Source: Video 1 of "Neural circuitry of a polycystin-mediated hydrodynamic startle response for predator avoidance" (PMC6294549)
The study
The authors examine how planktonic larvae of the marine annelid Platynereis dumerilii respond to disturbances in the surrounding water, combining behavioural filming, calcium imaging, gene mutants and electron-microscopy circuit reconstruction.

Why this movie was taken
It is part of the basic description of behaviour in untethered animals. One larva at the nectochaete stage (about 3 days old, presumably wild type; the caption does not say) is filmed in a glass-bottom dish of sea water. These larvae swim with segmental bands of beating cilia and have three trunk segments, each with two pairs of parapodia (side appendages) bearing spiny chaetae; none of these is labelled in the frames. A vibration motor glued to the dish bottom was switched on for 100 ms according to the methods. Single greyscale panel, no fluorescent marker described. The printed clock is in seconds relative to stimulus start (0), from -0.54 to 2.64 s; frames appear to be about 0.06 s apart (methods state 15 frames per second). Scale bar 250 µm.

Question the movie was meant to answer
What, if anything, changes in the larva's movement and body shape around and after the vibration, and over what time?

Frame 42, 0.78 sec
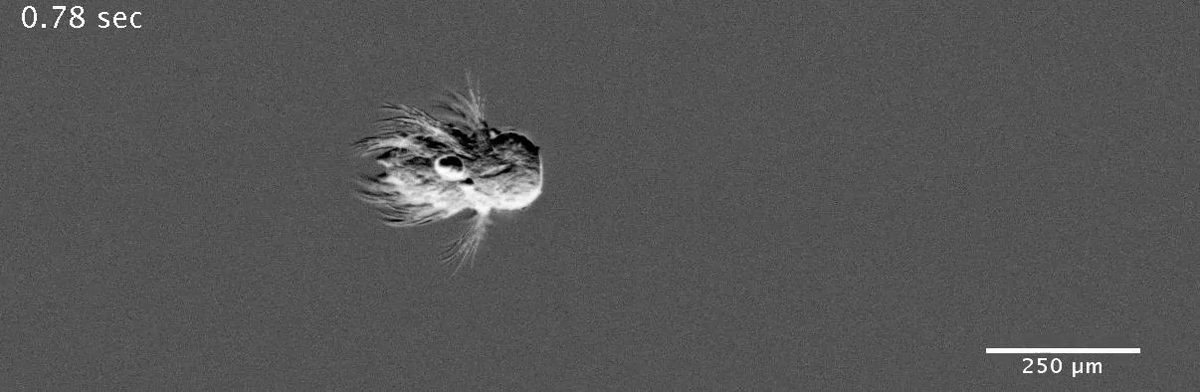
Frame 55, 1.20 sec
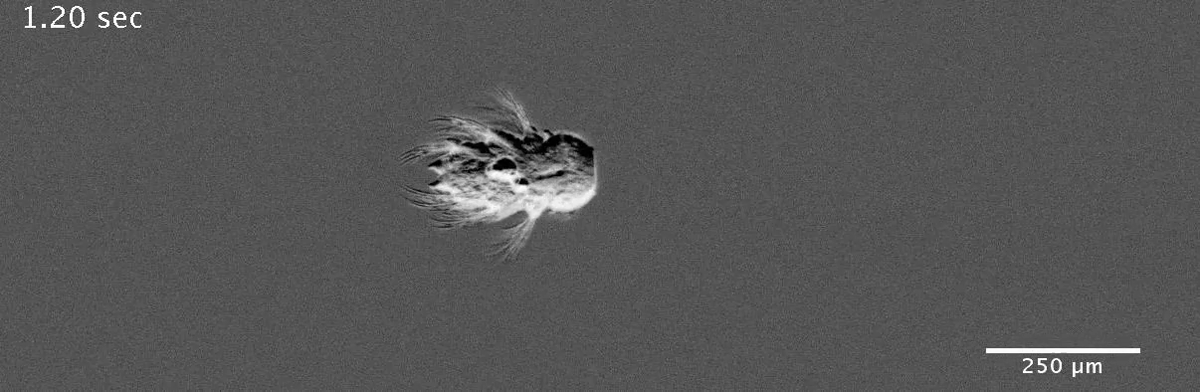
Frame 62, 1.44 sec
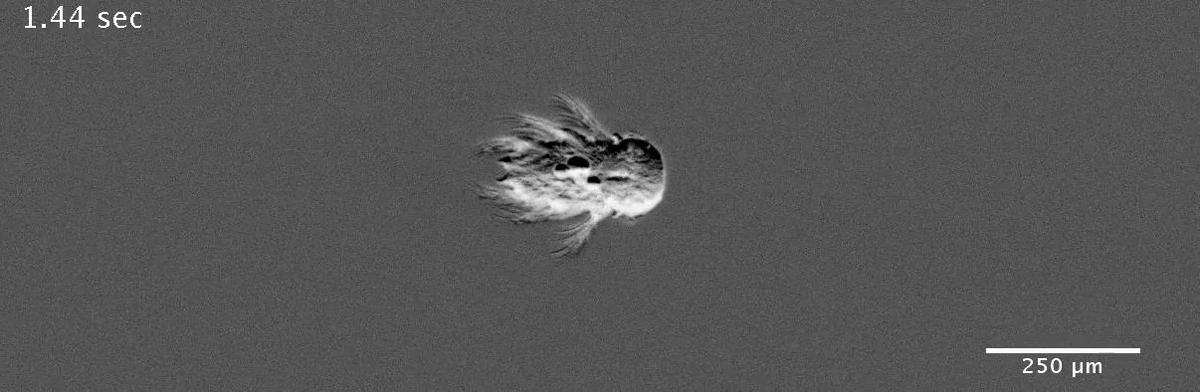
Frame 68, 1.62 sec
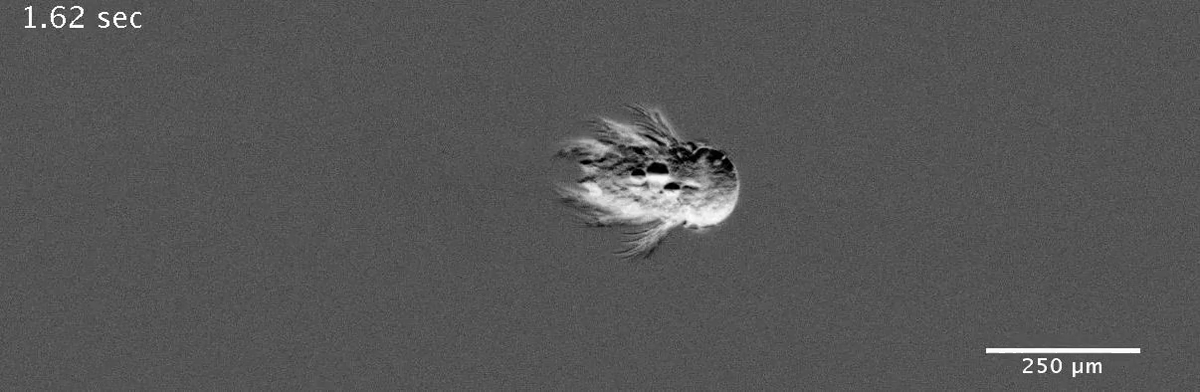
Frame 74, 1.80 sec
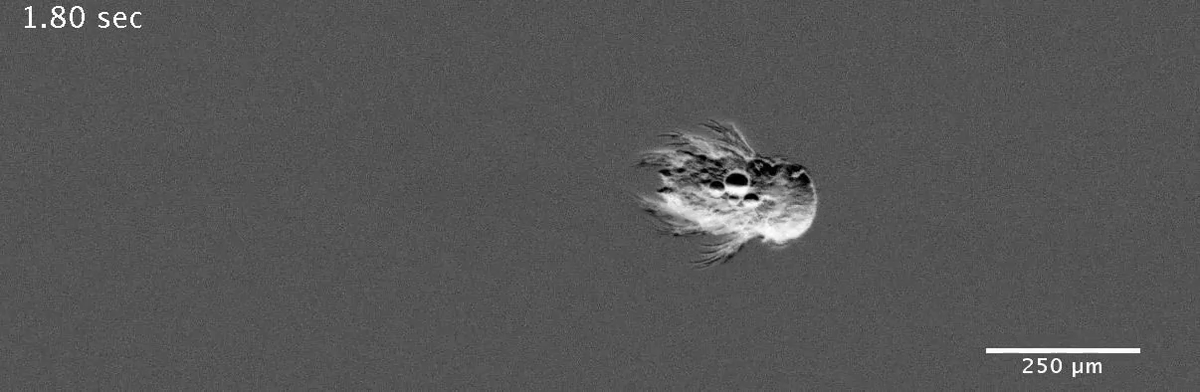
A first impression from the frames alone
Swimming recovers well before body posture. Frames: speed jumps at about 1.05 s and reaches about 70% of cruising by about 1.6 s, while chaetal span is still about 250 µm. Span returns to about 140 µm only at 2.64 s. Knowledge: other work describes motor neurons that contact both cilia and longitudinal muscle, and others that contact cilia only. Inference: the two effectors may be released by partly separate signals, with cilia freed while parapodial muscles stay active; slow passive muscle relaxation is the simpler alternative.

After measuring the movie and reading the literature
Startled larva swims again with bristles still spread
In one filmed larva, swimming returned to about 70% after a startle while the bristles were still about half spread, but the bristles began folding slightly earlier and finished folding before full speed returned, and the paper's average of 21 larvae shows no lead for swimming.

The deciding test is missing. No movie records cilia and parapodial muscle together after a startle, and speed and area cannot be paired by larva without the authors' source data. What follows is about order of recovery, not cause.

When the water is shaken, a Platynereis larva stops its cilia and throws out its bristled parapodia. The first reader proposed that swimming recovers well before posture. In the one larva of Video 1, the raw numbers hold: speed falls from about 956 to 114 µm/s, restarts at 0.96-1.08 s and reaches 752 µm/s at 1.62 s, with span still 252 µm; span is 149 µm at 2.64 s.

The summary is too strong. As fraction recovered, posture starts first (10% at 0.72-0.96 s against 1.02 s), the 25% order depends on threshold, swimming leads at 50% and 70% (1.62 s against 2.28-2.40 s), and posture finishes first (95% at 2.58 s, with speed at 82%). The two curves cross. Body roll contributes to the last part of the span loss.

Other movies split. In a tethered weak startle, flow alignment is back by about 165-190 ms while the trunk and chaetae move further from their resting image (correlation 0.53-0.56 at the end; head control 0.79; no-elevation clip 0.84-0.87). So cilia restart with posture away from rest, although that clip ends before posture returns. In the copepod movie bristles fold as speed rises, which counts against. The strong tethered startle ends too early. Altogether swimming or flow returned with posture away from rest in 2 of 3 testable events.

The paper mentions a 'slower recovery phase' and plots speed and area for 21 larvae. At 4 s only about a third of lost speed is back, while area is over half recovered, or roughly 40% if three odd traces are set aside by eye. Swimming does not lead on average, and this larva recovers faster than the mean.

The plainest account is one command with two effectors of different kinetics. Cilia are known to resume once their calcium starts to drop, muscle calcium declines gradually in Video 11, and spread bristles plausibly add drag (inference). Separate neural release is possible: posterior stimuli raise parapodia without stopping cilia, the weak startle was still changing posture as flow returned, and a later connectome paper proposes chaetal feedback that could end the startle. Nothing here chooses between them.

Verdict: a mid-recovery dissociation in one larva, a small new case of a separability the source paper already shows at onset, and not shown to be general.

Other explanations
1. Individual variation, no general order (about 22%). FOR: Fig. 1 supp. 1A,B, read by eye: mean speed falls about 0.8 mm/s and is still about 0.55 below baseline at 4 s (about one third recovered); mean area falls from about +0.0125 to +0.0045 mm2 (about 60%). Video 9 also lacks a lead. AGAINST: three area traces go strongly negative and distort the mean; setting them aside gives roughly 40%, so parallel rather than reversed (estimate). Traces cannot be paired by larva.
2. Separate neural release with ongoing muscle drive, the reader's preferred reading (about 15%). FOR: separable at onset (posterior stimuli often raise parapodia without ciliary closure; Fig. 9D); in the weak startle posture was still moving from rest as flow returned. AGAINST: in Video 1 posture begins folding before swimming restarts; no sustained muscle drive was measured.
3. Roll and projection make span look late (about 8%). FOR: clear roll after about 1.9 s. AGAINST: at 1.44-1.68 s chaetae are plainly spread at 560-750 µm/s, before most of the roll.
4. Passive folding by the swimming flow (about 5%). FOR: folding continues as speed rises. AGAINST: folding begins before the restart.

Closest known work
NEAREST: PMC6294549 (source, passages and figures opened). Same behaviour and both measures plotted through recovery in 21 larvae; posterior startles already show parapodia raised with cilia beating. Left as new: only the order of recovery within one anterior/whole-dish startle, in one larva.
PMC5531833 (passages opened): spontaneous arrests; cilia resume when calcium starts to fall; some vMNs innervate cilia and longitudinal muscle, one pair cilia only. No posture recovery after a startle found in what I read.
PMC12387772 (passages opened): proposes chaetal mechanoreceptor feedback via INsplit-CR to end a startle; no timing data seen.
PMC13245902 (passages opened): coral larvae, contraction with ciliary arrest at light-off, gradual swimming recovery.
PMC13499137 (passages opened): Nematostella larvae, independent ciliary and muscular systems, longer bodies generally swim faster.
PMC7017327 (abstract only): review of neuronal control of cilia.

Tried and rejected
Simple 'swimming first' order: rejected, posture leads at 10% and at completion. Threshold artefact: five thresholds, order stable at 10, 50, 70 and 95% but not at 25%. Repeated frames: present, removed before speeds. Motor-shaken frames at 0.00-0.18 s: not used for recovery. Residual motion of about 110 µm/s during arrest: drift or weak beating, cannot tell. Video 2 weak startle, first judged by eye, now measured with head and no-elevation controls: posture does not return, but it also does not show a relaxation phase. Video 9: counted against. Video 11 decay as a muscle-drive clock: rejected, no printed clock and slow indicator.

